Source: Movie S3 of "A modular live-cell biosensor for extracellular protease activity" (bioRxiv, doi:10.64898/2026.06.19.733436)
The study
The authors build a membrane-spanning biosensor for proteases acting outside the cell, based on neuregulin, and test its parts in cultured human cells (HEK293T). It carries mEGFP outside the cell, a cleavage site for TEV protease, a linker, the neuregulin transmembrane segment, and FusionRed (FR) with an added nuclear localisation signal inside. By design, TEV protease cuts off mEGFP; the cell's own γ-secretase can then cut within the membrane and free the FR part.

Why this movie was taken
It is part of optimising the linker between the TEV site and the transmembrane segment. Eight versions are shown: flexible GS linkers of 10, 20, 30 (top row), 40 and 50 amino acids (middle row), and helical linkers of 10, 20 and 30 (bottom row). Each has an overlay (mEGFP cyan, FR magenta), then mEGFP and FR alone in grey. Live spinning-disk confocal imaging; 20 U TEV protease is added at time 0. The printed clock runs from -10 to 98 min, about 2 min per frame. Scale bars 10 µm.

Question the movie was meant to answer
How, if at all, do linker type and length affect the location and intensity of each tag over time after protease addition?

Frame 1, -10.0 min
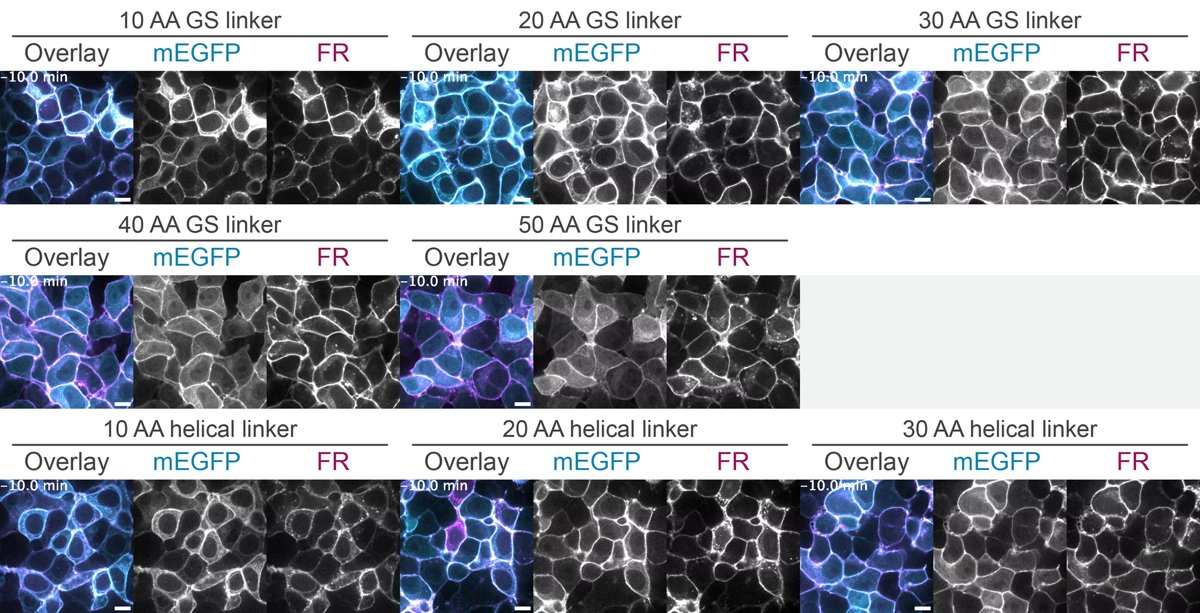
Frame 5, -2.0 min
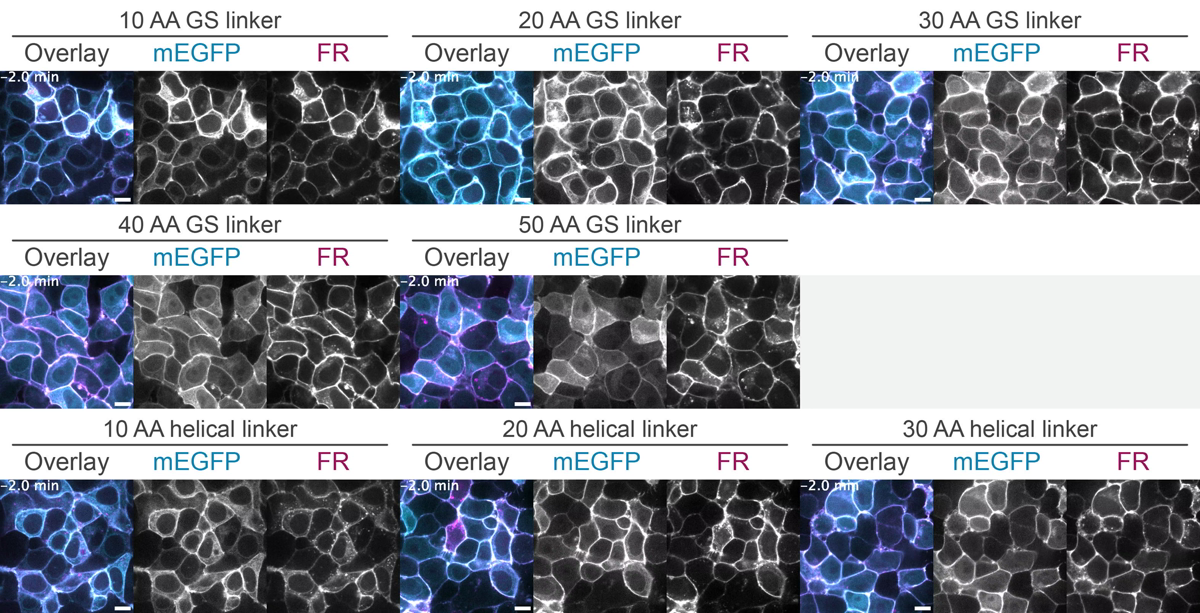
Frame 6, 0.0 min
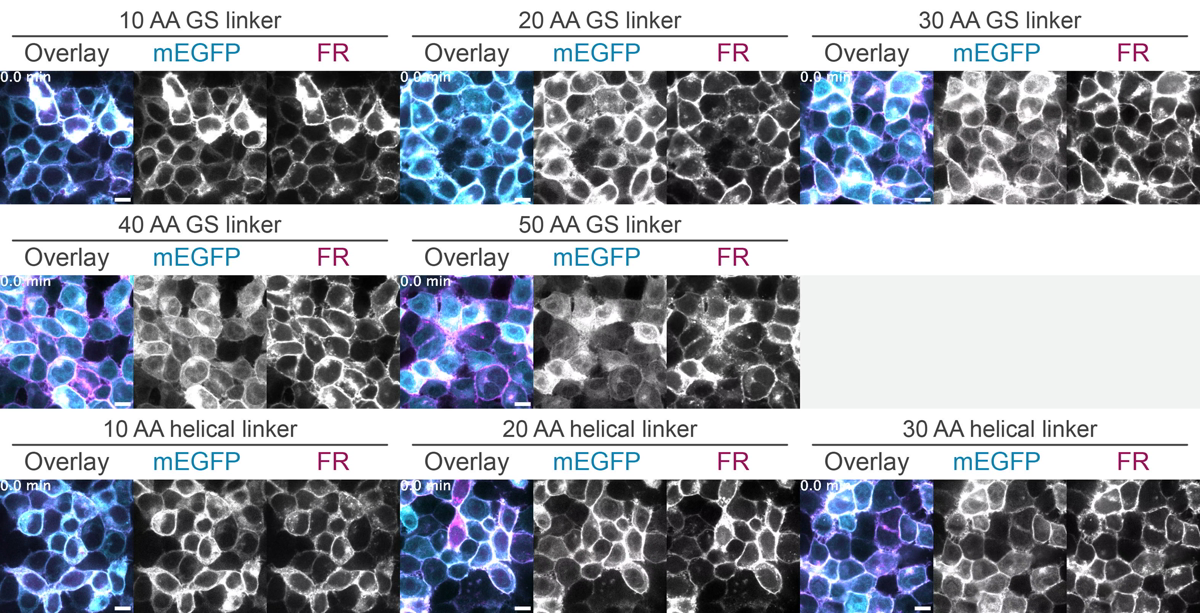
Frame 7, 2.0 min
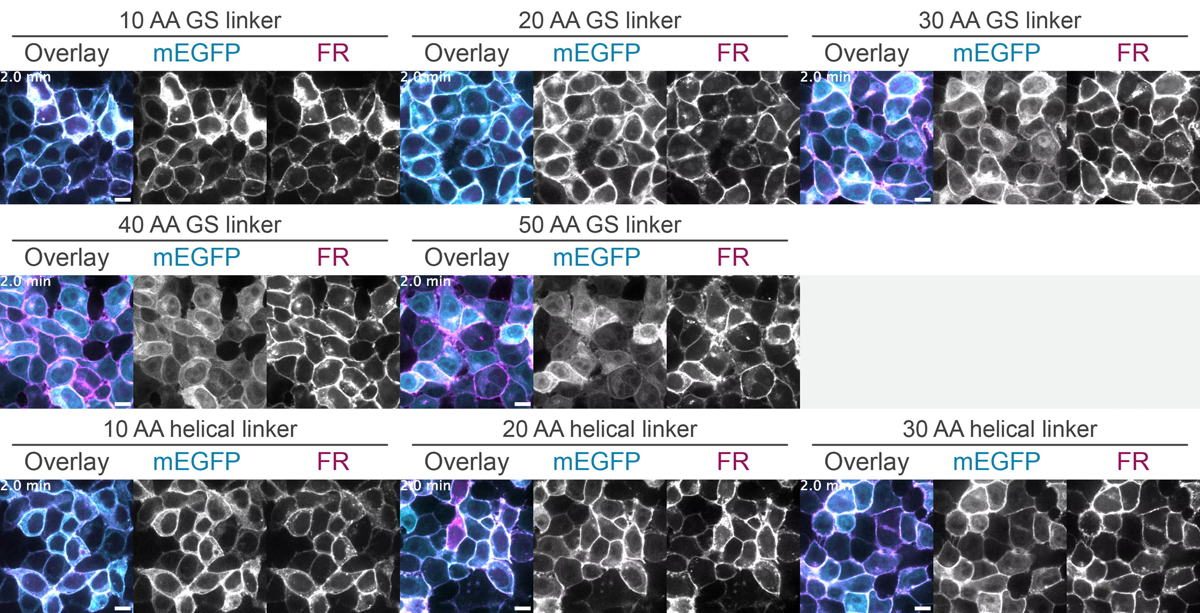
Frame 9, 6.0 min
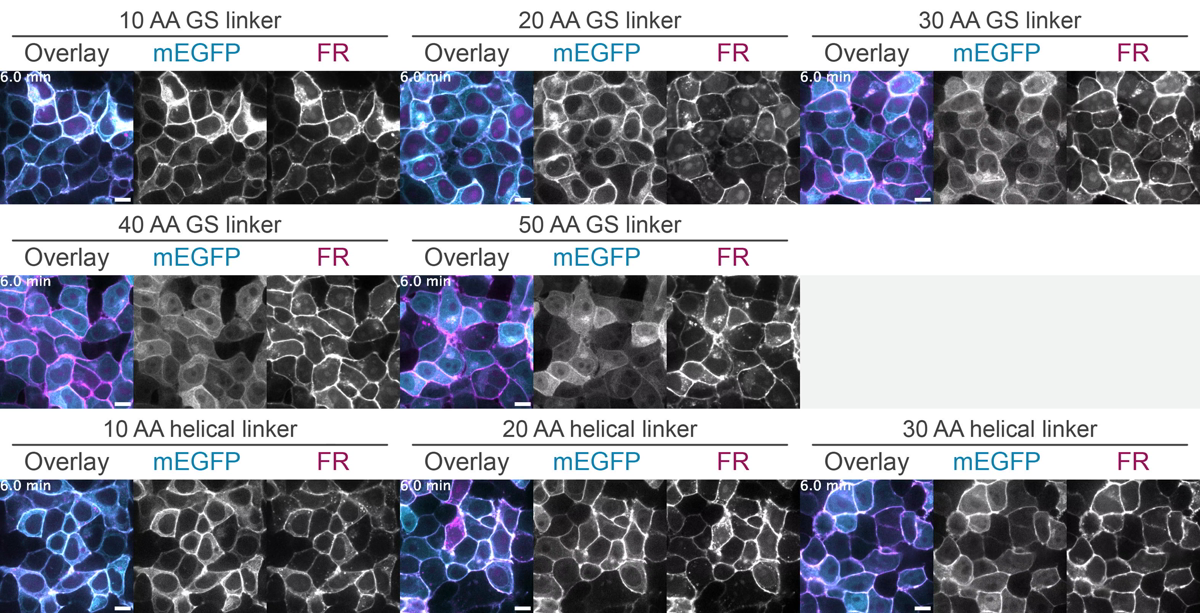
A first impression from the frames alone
Some cells hold a soluble mEGFP pool without FR, and it varies sharply between neighbours with similar FR borders. Seen: before TEV and to the end, some 50 AA GS cells are filled with diffuse mEGFP that enters the nucleus and leaves a dark nucleolus-like spot. Adjacent cells with comparable FR outlines have almost none. The FR channel does not match this pool. Established: a full sensor that merely missed the ER would still carry FR and its NLS, and released FR collects in nuclear spots here. Inference: the soluble species probably lacks mature FR and also escaped the secretory route, so a simple truncation with an intact signal peptide (which should be secreted) does not fully explain it. The patchiness suggests a heritable difference, such as rearranged repetitive linker DNA with altered translation. Proteolysis plus retrotranslocation from the ER, or immature FR, are alternatives. This pool would distort whole-cell mEGFP loss measurements for long linkers.

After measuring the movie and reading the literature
Loose mEGFP inside cells with longer flexible linkers
With flexible linkers of 30 to 50 amino acids, 44 of 45 measured cells already held, before any protease was added, extra green signal inside the cell without matching red, and with 40 and 50 it was about as strong in the nucleus as around it; what makes it is untested.

Limits first: this rests on one display-scaled field per linker version, and cause was not tested. No blot, inhibitor or sequence is available, and the planned measurement of Movie S2 failed.

The sensor should be a membrane outline in both colours or, after TEV and gamma-secretase, a red nucleus with green gone. Versions with longer flexible linkers show a third state: green inside the cell without matching red. Before TEV it is present in 44 of 45 cells with 30 to 50 residue GS linkers, against 6 of 28 with 10 or 20. Interior mEGFP relative to the rim rises (0.22, 0.16, 0.29, 0.43, 0.57) while FR stays at 0.15 to 0.23. The method does detect nuclear FR where it exists (Notch, 0.70). At frame 40, mEGFP is largely kept out of nuclei with 10 and 20 residues (0.41, 0.42), intermediate with 30 (0.70) and near-equal with 40 and 50 (0.94), though single nuclei overlap. The helical series is weaker: 8 of 15 cells at 30 residues, with a median ratio of 1.41 just above the highest 20 residue control, 1.31.

The claim of sharp differences at similar FR borders is only partly right. In the 50 residue panel nuclear mEGFP follows the FR border (rho 0.82 and 0.87), but about twofold differences remain at equal borders. Spread beyond FR is like that of the GS20 panel and larger than in three others. Polyclonal lines allow expression and clonal differences; rearranged linker DNA is not needed, nor fully excluded.

Two measurements count against a clean separate species: interior FR also follows nuclear mEGFP (rho 0.89 and 0.62), and within-nucleus correlation is positive in GS40 and GS50.

My preferred cause, at about 35%, is degradation from the cytosolic end that leaves folded mEGFP behind, as shown for a yeast substrate. The CD28 version gives weak support (12 of 12 nuclei). Dark nuclei by eye in the C-terminal-NLS version, and ClpX data on tail length and glycine position, count against it.

A practical consequence is possible. Core mEGFP in 50 residue cells did not fall (56 to 63) while the rim fell from 114 to 82. Rim minus core leaves 0.39, 0.45, 0.29 and 0.33 of the start for GS20, 30, 40 and 50 (arithmetic on a check medians, few cells late, not monotonic). The rise in residual mEGFP in Fig. 1h might thus partly reflect this pool, visible but not discussed in Fig. S3a.

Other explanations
1) Truncated product from splicing, frameshift or early termination in the repeats (about 20%). For: lack of FR, length dependence. Against: with the CD4 signal peptide it should be secreted, so a second targeting failure is needed. 2) Failed ER targeting, then loss of the FR half (about 15%). For: cytosolic and nuclear mEGFP. Against: needs FR-specific loss; pre-TEV FR core/rim equals controls. 3) ER reflux of folded GFP (about 10%). For: known in yeast. Against: needs acute stress and size limits there; mEGFP must first leave its anchor. 4) Rearranged linker DNA in some clones (about 7%). For: polyclonal piggyBac lines and twofold differences at equal FR. Against: 44 of 45 cells affected, graded with expression. 5) Dark or immature FR on intact sensor (about 3%). Against: nuclear FR half-life is given as 149 min. 6) Out-of-focus light, bleed-through or scaling (about 5%). For: interior FR also follows mEGFP. Against: FR core/rim is flat and controls give 0.82-1.31; markers are NLS-BFP and myr-iRFP. Remaining 5%: other construct differences.

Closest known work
Nearest: PMC11066878 (opened in part), yeast ERAD substrate with folded luminal DHFR; degradation from the cytosolic end leaves the folded domain, more so at high expression. Same: a folded luminal domain can outlast the cytosolic part. Differs: yeast, induced ubiquitination, no linker series; here no fragment was shown. Left as new: the measured link of an interior mEGFP pool to GS linker length in human cells. PMC6787058 (opened in part): proteasome releases a folded-domain fragment in vitro. PMC9531181 (opened in part): ClpX; polyglycine beside the folded domain promotes release, longer tails reduce it; caution for this reading. PMC7317852 (opened in part): ER reflux of GFP in stressed yeast. Nine searches of the open literature found no report of this linker effect; not exhaustive.

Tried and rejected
First rim mask counted pixels outside cells; rim values void, replaced in a check. Movie S2 nuclei and a pooled rim-minus-core analysis crashed; no numbers used. Patchiness by regression on FR was inconclusive: GS50 exceeds GS10, H10 and H20 but not GS20, GS30 or H30. Within-nucleus correlations went against a simple separate-nucleolus reading in GS40 and GS50. Hand-marked nuclei were not chosen blind.

